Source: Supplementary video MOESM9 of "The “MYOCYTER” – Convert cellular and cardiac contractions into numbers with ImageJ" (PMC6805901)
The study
The authors wrote a free ImageJ macro that turns videos of contracting cells or whole hearts into numbers, using the difference between successive frames ('speed') and between each frame and a reference frame ('amplitude'). They test it on synthetic videos, isolated mouse heart cells, mouse heart and water flea hearts.

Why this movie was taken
It is an example of a whole heart in place. A male NZO mouse, 9.5 months old, was anaesthetised with isoflurane and killed by cervical dislocation, and the chest was opened to expose the still beating heart. It was filmed directly with an iPhone 6s, reportedly at 240 frames per second. Single greyscale view, no fluorescent marker; brightness is ordinary light from the tissue. No clock or scale bar is visible; the playback timing of this file is not stated.

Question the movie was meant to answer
Can the motion of a whole heart be measured from a simple video, and how should thresholds be set to follow it over time?

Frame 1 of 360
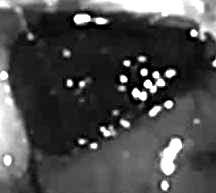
The organ here is a mouse heart, probably left in place in the opened chest and still beating without commands from the brain. Pacemaker cells in the sinoatrial node depolarise spontaneously, and their signal spreads through the atria, pauses at the atrioventricular node, then runs through the Purkinje fibres into the ventricles. In each cardiomyocyte, calcium entry triggers further release from the sarcoplasmic reticulum, myosin pulls on actin, and the wall shortens; SERCA and the sodium-calcium exchanger then clear the calcium and the wall relaxes.

After cervical dislocation, breathing stops, so this muscle is presumably running short of oxygen; together with residual isoflurane and cooling, that would be expected to slow and weaken the beat. The experiment asks whether surface motion alone can report that rhythm.

The dark tissue is probably a blood-filled part of the heart, since haemoglobin absorbs light, especially when deoxygenated. The paler tissue across the oblique border could be thicker ventricular muscle or a neighbouring organ; its identity needs motion to settle. The wet surface throws bright glints that will shift as the wall tilts, exaggerating apparent motion. A single frame cannot show whether the heart is contracting, filling or resting, so this serves as the starting position.

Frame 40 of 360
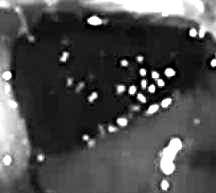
The dark heart tissue rests through most of this interval, then starts to move abruptly, probably with the onset of a contraction. Its surface and borders hold their places through frame 36. By frame 40 its left edge has drawn inward by nearly half of what proves a small excursion, the oblique border has retreated too, and glints across the wall have shifted together or re-formed as it tilts. At rest, inward-rectifier potassium current would hold the myocytes polarised with low calcium while pacemaker cells drift toward threshold. The sudden start fits near-synchronous activation through gap junctions, although a tug from a neighbouring chamber is possible.

The pale tissue across the oblique border barely moves, so it is less likely to be actively contracting muscle here; a neighbouring organ or a ventricle not yet activated both remain possible.

If these are consecutive frames at 240 per second, the pause lasts at least 150 ms. Conscious male C57BL/6N mice have a full cycle near 79 ms and isoflurane-anaesthetised ones near 142 ms, with a range of about 112 to 202 ms (PMC10290602). This heart is therefore slow, but the pause alone is no sign of failure.

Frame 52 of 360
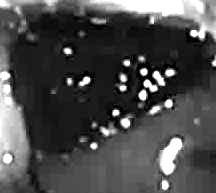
The dark heart tissue completes its contraction and then recoils. Shortening continues past frame 40 to about frame 44, with the left edge and oblique border still closing in; the left edge then springs outward between frames 45 and 48 while glints on the wall merge and regroup. Underneath, SERCA would be pumping calcium back into the sarcoplasmic reticulum, releasing myosin from actin, while elastic recoil and returning blood stretch the wall outward. Surface motion alone cannot separate these from passive movement.

The wall has not come to rest. From frame 48 to 52 the middle of the left edge bows slightly inward again, by roughly a quarter of the first excursion, while the central glints stay nearly fixed. This could be an elastic rebound of the wall, or a push from a neighbouring chamber that contracts later.

If the frames are consecutive at 240 per second, shortening took about 30 ms and the fast recoil about 15 to 20 ms, so relaxation is still quick despite the presumed lack of oxygen.

The pale tissue shifts by only a fraction of the chamber's movement, as if nudged. It shows no contraction of its own, although delayed or blocked atrioventricular conduction remains possible.

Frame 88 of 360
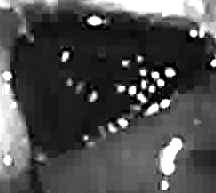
The heart finishes settling, rests, then starts a second beat. The left edge, bowed inward again after the first recoil, peaks near frame 53 and eases back outward until about frame 70. In step with this, the glint near the upper edge, which shrank during contraction, returns between frames 66 and 72. Both fit a wall that regains its resting shape slowly, perhaps as blood refills the chamber or as a neighbour stops pressing on it. The wall then holds almost still until frame 84.

At frame 85 its glints begin to rearrange, and by frame 88 its left edge and oblique border have drawn inward, as in the first beat. Pacemaker cells have probably reached threshold again, their funny current and calcium clock driving the slow drift and L-type calcium channels the upstroke.

The two onsets lie about 48 frames apart. If frames are consecutive at 240 per second, that is 200 ms, or 300 beats per minute: slow for a mouse, at the low edge of the range under isoflurane (PMC10290602).

The pale tissue shows no contraction of its own through this rest, far beyond a normal atrioventricular delay, so a normally conducted ventricle is unlikely; a neighbouring organ or conduction block remains possible.

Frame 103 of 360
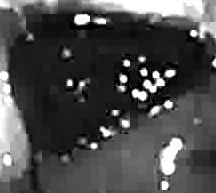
The heart completes its second beat, and the dark wall relaxes and recoils much as it did in the first. Shortening continues to about frame 92; the left edge then springs outward between frames 94 and 96, with no clear hold between the two. The wall turns straight from shortening to lengthening, and the recoil is the faster half: about 30 ms in and 15 ms out if frames are consecutive at 240 per second. Calcium is probably already falling as shortening peaks, and lengthening follows as cross-bridges let go. In rodent myocytes SERCA does most of this calcium removal, so its ATP supply is probably still adequate, though elastic recoil and refilling blood may drive part of the outward motion.

The second inward bowing that followed the first beat is now slight, and the upper-edge glint is already back by frames 99 to 103. The wall therefore regains its resting shape sooner than after the first beat.

From onset to the end of recoil took about 11 frames, or 45 ms. Such a short cycle would suit an atrium, whose myocytes have brief action potentials and rapid calcium uptake, but this view cannot confirm the chamber. The pale tissue beyond the oblique border again shows no contraction of its own.

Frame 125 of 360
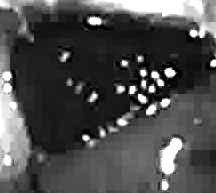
The heart begins a third contraction after a shorter rest, so pacemaker firing is probably not perfectly regular. From frame 103 to 121 the dark wall holds nearly still; only a few glints along its oblique border and edges change gradually, which could reflect slow filling or a slight tilt. By frame 125 its left edge and oblique border have drawn inward and merged glints have split apart, the abrupt change seen at earlier onsets.

This onset follows the second by about 33 to 43 frames, against 42 to 55 before. If frames are consecutive at 240 per second, that is roughly 140 to 180 ms, or 335 to 435 beats per minute. Steeper pacemaker depolarisation or an early ectopic impulse could shorten the interval; dropped frames could mimic it, and two intervals cannot establish a trend.

The pale tissue's large glint stays fixed again, further favouring a neighbouring organ.

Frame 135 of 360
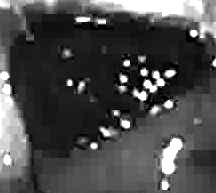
The heart finishes its third beat, and the dark wall passes from shortening into rapid relaxation. Its left edge draws in further to about frame 129, and glints along the oblique border keep regrouping. The wall then springs outward between frames 130 and 132. By frame 133 the glint pattern is nearly stable, and the left edge stays close to its resting place, with only a trace of the renewed inward bowing seen after the first beat. Falling calcium probably releases cross-bridges in the fast phase.

This beat is the smallest so far: the dark surface in view shrinks by about 6%, against 8.6% and 7.3% in the two before. A weaker beat after a short rest is what mechanical restitution predicts, since a short interval leaves the sarcoplasmic reticulum less refilled with releasable calcium (a rule described in PMC13526725, from ventricular data). Less time to fill with blood could do the same, and surface area is not force.

From onset to the end of recoil took about 11 frames, or 45 ms if they are consecutive at 240 per second, the same as before. The short rest therefore reduced the size of the beat without visibly slowing relaxation.

The pale tissue again shows no contraction following this beat.

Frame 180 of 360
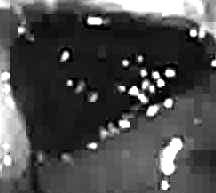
The heart rests through a longer diastole and then begins its fourth beat. The upper-edge glint returns between frames 136 and 144, soon after recoil, then lengthens and divides, while one glint along the oblique border fades. The dark wall otherwise holds until frame 177, consistent with slow refilling or tilt while pacemaker cells drift toward threshold. Glints change from frame 178, and by frame 180 they have rearranged across the wall while the left edge has already covered about a third of its inward excursion, so shortening is under way.

This onset follows the third by about 56 frames, or 235 ms if frames are consecutive at 240 per second. The short interval before it was therefore not the start of a sustained acceleration. A short interval followed by a long one suits a premature atrial impulse and a pause, but fluctuating sinoatrial firing under low oxygen could do the same, and surface motion cannot show where the impulse began.

The pale tissue remains essentially still.

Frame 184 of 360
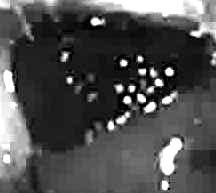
The heart's fourth beat is now in its shortening phase, confirming that frame 180 caught its start. The dark wall's left edge draws inward while the oblique border retreats toward the middle of the chamber, and glints inside the wall shift little. Opposite edges closing on a fairly steady centre fit active shortening better than a sideways tug from a neighbouring chamber, though passive emptying could also narrow the outline.

The inward movement builds over four frames without a visible reversal, about 17 ms if these are consecutive at 240 per second. Underneath, calcium released from the sarcoplasmic reticulum is probably binding troponin C and letting more myosin heads attach to actin, so myocytes shorten together. Merged glints split and the row along the oblique border regroups, probably as the wet surface changes curvature; glints cannot measure force.

The pale tissue beyond that border still shows no contraction, while tissue along the left edge appears to follow passively.

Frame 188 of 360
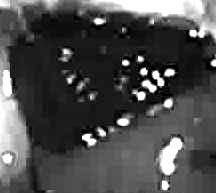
The heart's fourth beat turns from shortening to relaxation. The dark wall holds its drawn-in outline to about frame 185, then its left edge springs outward, mainly between frames 186 and 188, while the oblique border eases back slightly. Calcium is probably falling as SERCA refills the sarcoplasmic reticulum, so fewer cross-bridges hold and stretched elastic elements, with returning blood, can lengthen the wall.

Glints on the middle of the wall begin to vanish and merge by frame 186, slightly ahead of the main edge movement. Relaxation may therefore start unevenly, although reflections respond to tiny changes in slope and could simply reveal it sooner. At 240 frames per second, the turn from hold to recoil takes about 10 to 15 ms, so the longer preceding rest has not made relaxation obviously sluggish. The wall has not yet settled.

The pale tissue's large glint stays fixed throughout.

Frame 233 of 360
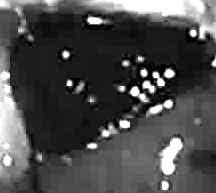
The heart completes its fourth relaxation, rests, then starts a fifth beat. The dark wall's fast recoil ends by about frame 190. The middle of its left edge then bows inward again until frame 194, by about a third of the beat's excursion, and eases back by roughly frame 208. The upper edge regains its broad glint only between frames 204 and 210.

This late second movement followed the first beat just as clearly but was slight after the second and third. It starts about 50 ms after contraction onset if frames are consecutive at 240 per second. In male C57BL/6N mice under isoflurane the atrium-to-ventricle (PR) interval is about 43 ms, with a range near 32 to 64 ms (PMC10290602), so a second chamber contracting in sequence and pressing on this wall is one possibility. An elastic rebound, larger after a fuller beat, would also fit.

The wall is then nearly still to frame 230. From frames 231 to 232 its glints abruptly regroup, and by frame 233 the left edge has moved in only slightly, so shortening has just begun.

This onset follows the fourth by about 53 frames, or 220 ms. The long interval after the early third beat therefore now looks ordinary rather than a special pause: one early impulse could have reset the pacemaker, but irregular sinoatrial firing remains possible.

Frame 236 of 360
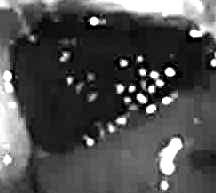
The heart's fifth beat moves into visible shortening, confirming that frame 233 caught its onset. The dark wall's left edge and oblique border both draw inward progressively across these frames, without a sudden step. Merged glints along the border and in the nearby cluster separate as the wall curves, as they did in the fourth beat.

Opposite sides closing together fits active shortening, with myocytes activated nearly at once through gap junctions. The two sides are not exactly together: the border region reaches half of its change about one frame before the left edge, or some 5 ms at 240 per second. That could reflect spread of activation across the wall, but glints also exaggerate small tilts, so this movie can hardly resolve which side was activated first. Rising calcium is probably still recruiting cross-bridges, since the wall shows no recoil yet.

Glints again changed before the outline, perhaps because tension first alters the wall's slope, though reflections simply reveal small movements sooner. The pale tissue shifts by only a small fraction of the chamber's movement, probably nudged by it.

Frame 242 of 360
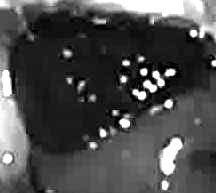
The heart's fifth beat reaches peak shortening and passes into relaxation. The dark wall keeps drawing in to about frames 238 to 239. Glints in the middle of the wall then merge or vanish, mostly between frames 239 and 241, while the oblique border eases outward. The left edge springs outward between frames 240 and 242 and is then most of the way back. Glints near the oblique border are still regrouping, so the wall has probably not fully settled.

Falling calcium lets tropomyosin cover actin's binding sites again, but each attached myosin head also needs fresh ATP to let go. Badly depleted muscle would stiffen toward rigor, so this quick recoil, about 15 ms at 240 frames per second, suggests that usable ATP remains. Compressed titin and returning blood may help push the wall outward.

Glint changes lead the left edge's largest movement, as in the fourth beat. This hints at a repeatable regional sequence, although reflections may simply reveal relaxation sooner. The pale tissue drifts back from a slight nudge but does not contract on its own.

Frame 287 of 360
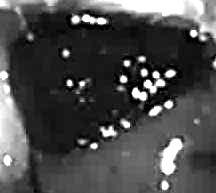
The heart completes its fifth relaxation and then stays in diastole, with no sixth beat visible by frame 287. The left edge was already most of the way back by frame 242; between frames 243 and 249 it bows inward again, by under a fifth of the beat's excursion, and settles by about frame 258. The outline then holds. The myocytes are probably polarised with low calcium while pacemaker cells drift toward threshold.

The fifth onset lies about 55 frames back, or 230 ms if frames are consecutive at 240 per second, so this interval already nearly matches the longest earlier one. Oxygen shortage, cooling and residual anaesthetic could all slow the funny current and calcium clock, but a single long interval may be ordinary irregularity.

The upper-edge glint returns between frames 246 and 255, then lengthens and divides up to frame 279, as if slow refilling bent the wall. It has now come back early after the second, third and fifth beats and late after the first and fourth, the two with the clearest second inward movement. The glint therefore probably tracks that later displacement of the wall rather than a step at a fixed time.

The pale tissue again shows no contraction.

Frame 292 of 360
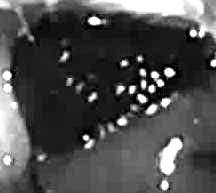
The heart breaks its long diastole with a sixth contraction. The first glint changes in the dark wall come at about frames 288 to 289; the left edge then moves inward mainly between frames 290 and 292, while the oblique border retreats and its merged glints split. There is no recoil yet, so rising calcium is probably still recruiting cross-bridges.

This onset follows the fifth by about 57 frames, or nearly 240 ms if frames are consecutive at 240 per second, near 250 beats per minute. It may be the longest interval so far, which would fit slower pacemaker depolarisation from cooling or oxygen shortage, but it barely differs from the interval before the fourth beat, so a slowing trend is unproven.

The upper-edge glint, which lengthened during diastole, shrinks as contraction begins. This supports reading it as a sign of the relaxed wall's shape, perhaps set by filling, although a tilt could do the same. The pale tissue shifts only slightly toward the chamber, probably pulled along by it.

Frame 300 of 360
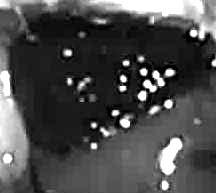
The heart's sixth beat turns from shortening to recoil. The dark wall's left edge draws in further from frame 292 to about frame 295, is near its limit through frame 297, then moves outward mainly between frames 297 and 299, while glints along the oblique border regroup. Calcium is probably falling and cross-bridges releasing, with elastic recoil and returning blood helping to lengthen the wall.

Glints in the central cluster rearrange between frames 296 and 297, again before the edge moves. This order now appears in three successive beats, so it is repeatable, but the lead is under a frame or so and could still be reflections revealing small slope changes early.

Recoil begins about 8 or 9 frames after the first visible change, or roughly 35 ms if frames are consecutive at 240 per second, much as in earlier beats. The irregular rhythm therefore lies mainly in the rests, pointing to pacemaker timing more than to altered myocyte relaxation.

The upper-edge glint keeps fading during recoil, so it does not simply follow the left edge; later filling or tilt may restore it. The pale tissue does not contract, keeping only the slight offset it gained with this beat.

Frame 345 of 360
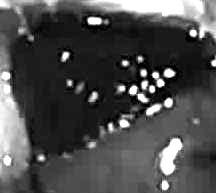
The heart finishes its sixth relaxation, rests, and begins a seventh contraction by frame 345. The dark wall does not settle at once: from frame 301 to about 305 its left edge bows inward again, by over a third of the beat's excursion, and eases back by about frame 315. It then stays almost unchanged to frame 341, while pacemaker cells presumably drift toward threshold. By frame 345 merged glints in the central cluster and along the oblique border have split, and the left edge has drawn slightly inward, so shortening is in an early phase.

The second inward movement was also clear after the first and fourth beats. The fourth and sixth followed the two longest known rests, and the movement was least after the shortest. Longer filling could enlarge an elastic rebound, or strengthen a later contraction in a neighbouring chamber; the movie cannot separate these.

This onset follows the sixth by about 54 frames, or 225 ms if frames are consecutive at 240 per second. The previous long interval therefore did not lead to clear slowing; fluctuating pacemaker firing fits better than progressive decline over this short record.

The upper-edge glint returns between frames 311 and 317, as the bowing ends, lengthens during rest and shrinks with the new contraction. This supports a link to diastolic wall shape, perhaps filling, though tilt remains possible.

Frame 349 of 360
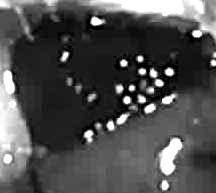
The heart's seventh beat develops into nearly full shortening, confirming that frame 345 caught an early phase. The dark wall's left edge moves further inward and the oblique border retreats toward the chamber, step by step over four frames and without recoil. Calcium is probably still high enough for myosin heads to keep cycling on actin while the myocytes shorten together. If the frames are consecutive at 240 per second, this stretch lasts about 17 ms, similar to the fourth beat, which followed a comparably long rest.

The border's lower corner draws back while glints in the central cluster split or fade with little drift. Tissue on the left follows the edge inward, probably pulled passively. The pale tissue is nudged toward the chamber by about a fifth of the left edge's excursion. The chamber therefore mostly slides over this neighbour or uncovers it, and pulls it only a little. That suggests contact that transmits some pull, though it does not identify the tissue.

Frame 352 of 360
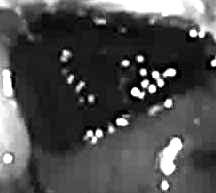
The heart's seventh beat turns from shortening to relaxation. The dark wall stays drawn in through frame 350. By frame 351 several central glints have vanished or merged and the oblique border has eased outward. The left edge recoils most clearly by frame 352, so relaxation has begun but not finished.

Mouse myocytes have strong outward potassium currents that repolarise them quickly and curtail calcium entry. Here this probably lets SERCA and the sodium-calcium exchanger outpace calcium supply, so cross-bridges release while elastic recoil, perhaps with returning blood, lengthens the wall.

The central glints have now changed before the left edge's main movement in four successive beats. The border's early easing means this order may be more than reflection, perhaps with tissue near the border relaxing or being released first. A lead of about one frame, some 4 ms at 240 per second, is too short to prove it, and tilt could do the same. The pale tissue's large glint stays fixed.

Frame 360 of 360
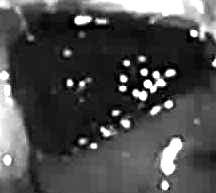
The heart completes the recoil of its seventh beat but has not fully settled when the record ends. The dark wall's left edge moves outward until frames 353 to 354, and the oblique border's lower corner spreads back over the pale tissue. From frame 355 to about 357 the left edge bows slightly inward again, as after most beats, and it is still there at frame 360, drawn in by about a third of a full excursion. Rapid cross-bridge release suits the fast phase; the later movement could be elastic rebound or a neighbouring chamber contracting.

The upper-edge glint reappears from about frame 355 and brightens to the end, an early return like those after the second, third and fifth beats. Filling could restore this wall shape, though tilt remains possible.

Six onset-to-onset intervals average about 51 frames, or roughly 283 beats per minute if frames are consecutive at 240 per second. Pacemaking, impulse spread through this chamber and relaxation therefore all persist, with irregular rests but no clear decline. The pale tissue has never contracted on its own, only been nudged slightly with the chamber, and is probably a neighbouring organ, although conduction block is not excluded.

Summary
The dark, probably blood-filled chamber of this mouse heart beats seven times. Pacemaker cells presumably start each beat, gap junctions spread it, and calcium lets myosin shorten the myocytes. Contractions start at about frames 37, 85, 121, 178, 231, 288 and 342. The left edge and oblique border draw inward for about 7 or 8 frames, then recoil at once in about 4 as calcium is presumably cleared and cross-bridges release. If frames are consecutive at 240 per second, that is about 30 ms in and 15 to 20 ms out, and the whole record lasts 1.5 s. After the recoil the left edge bows inward again, clearly after beats 1, 4 and 6, and settles slowly. Onsets are about 36 to 57 frames apart, averaging roughly 283 beats per minute, slow for a mouse. The third beat comes early and is the smallest, but no steady decline follows. By late diastole the chamber returns close to its first outline; at frame 360 it is still settling. The pale tissue is only nudged and is probably a neighbour.

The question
Partly. The movie shows that a simple video can capture heart rhythm: every beat stands clear of rest in both frame-to-frame speed and difference from a resting frame. Speed has two peaks per beat, the recoil peak higher (frames 233–238, then 239–242), but it does not fall back to its resting level between them. A low speed threshold therefore counts each beat once, while a high one would split it. A resting reference suits amplitude, but the baseline stays raised after the first beat and each recoil leaves a slow tail, so the amplitude threshold should sit above that tail and below the small third beat. The pale tissue gives a noise estimate, apart from its slight nudge. The paper's own thresholds are not shown, and glints prevent reading amplitude as force.

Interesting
First, the left edge moves inward a second time after recoil, about 45 to 50 ms after each onset, clearly after beats 1, 4 and 6 (peaks near frames 53, 194 and 305) and slightly after 2 and 3. Across the six beats with a known preceding interval, it tends to be larger after a longer one. This could be elastic rebound of a fuller chamber, or a second chamber contracting; the delay is close to the PR interval of about 43 ms in male C57BL/6N mice under isoflurane (PMC10290602). Confidence is high in the movement, low in its cause. A wider view with a simultaneous ECG would decide.

Second, rests vary more than contraction times, including the early third beat. This could mean an ectopic impulse or unstable sinoatrial firing under low oxygen. Confidence is moderate for irregularity, since dropped frames could contribute, and low for cause. Longer timestamped recordings with atrial electrodes or optical mapping would test it.

Third, the early third beat shrinks the visible dark surface by about 6%, against roughly 7 to 9% in the others, although its early shortening (frame 125) looks much like that of the sixth (frame 292). Incomplete recovery of calcium release or less filling could explain this. Confidence is low, with one early beat and no measure of force. Pacing at set intervals with calcium dye and pressure recording would test it.

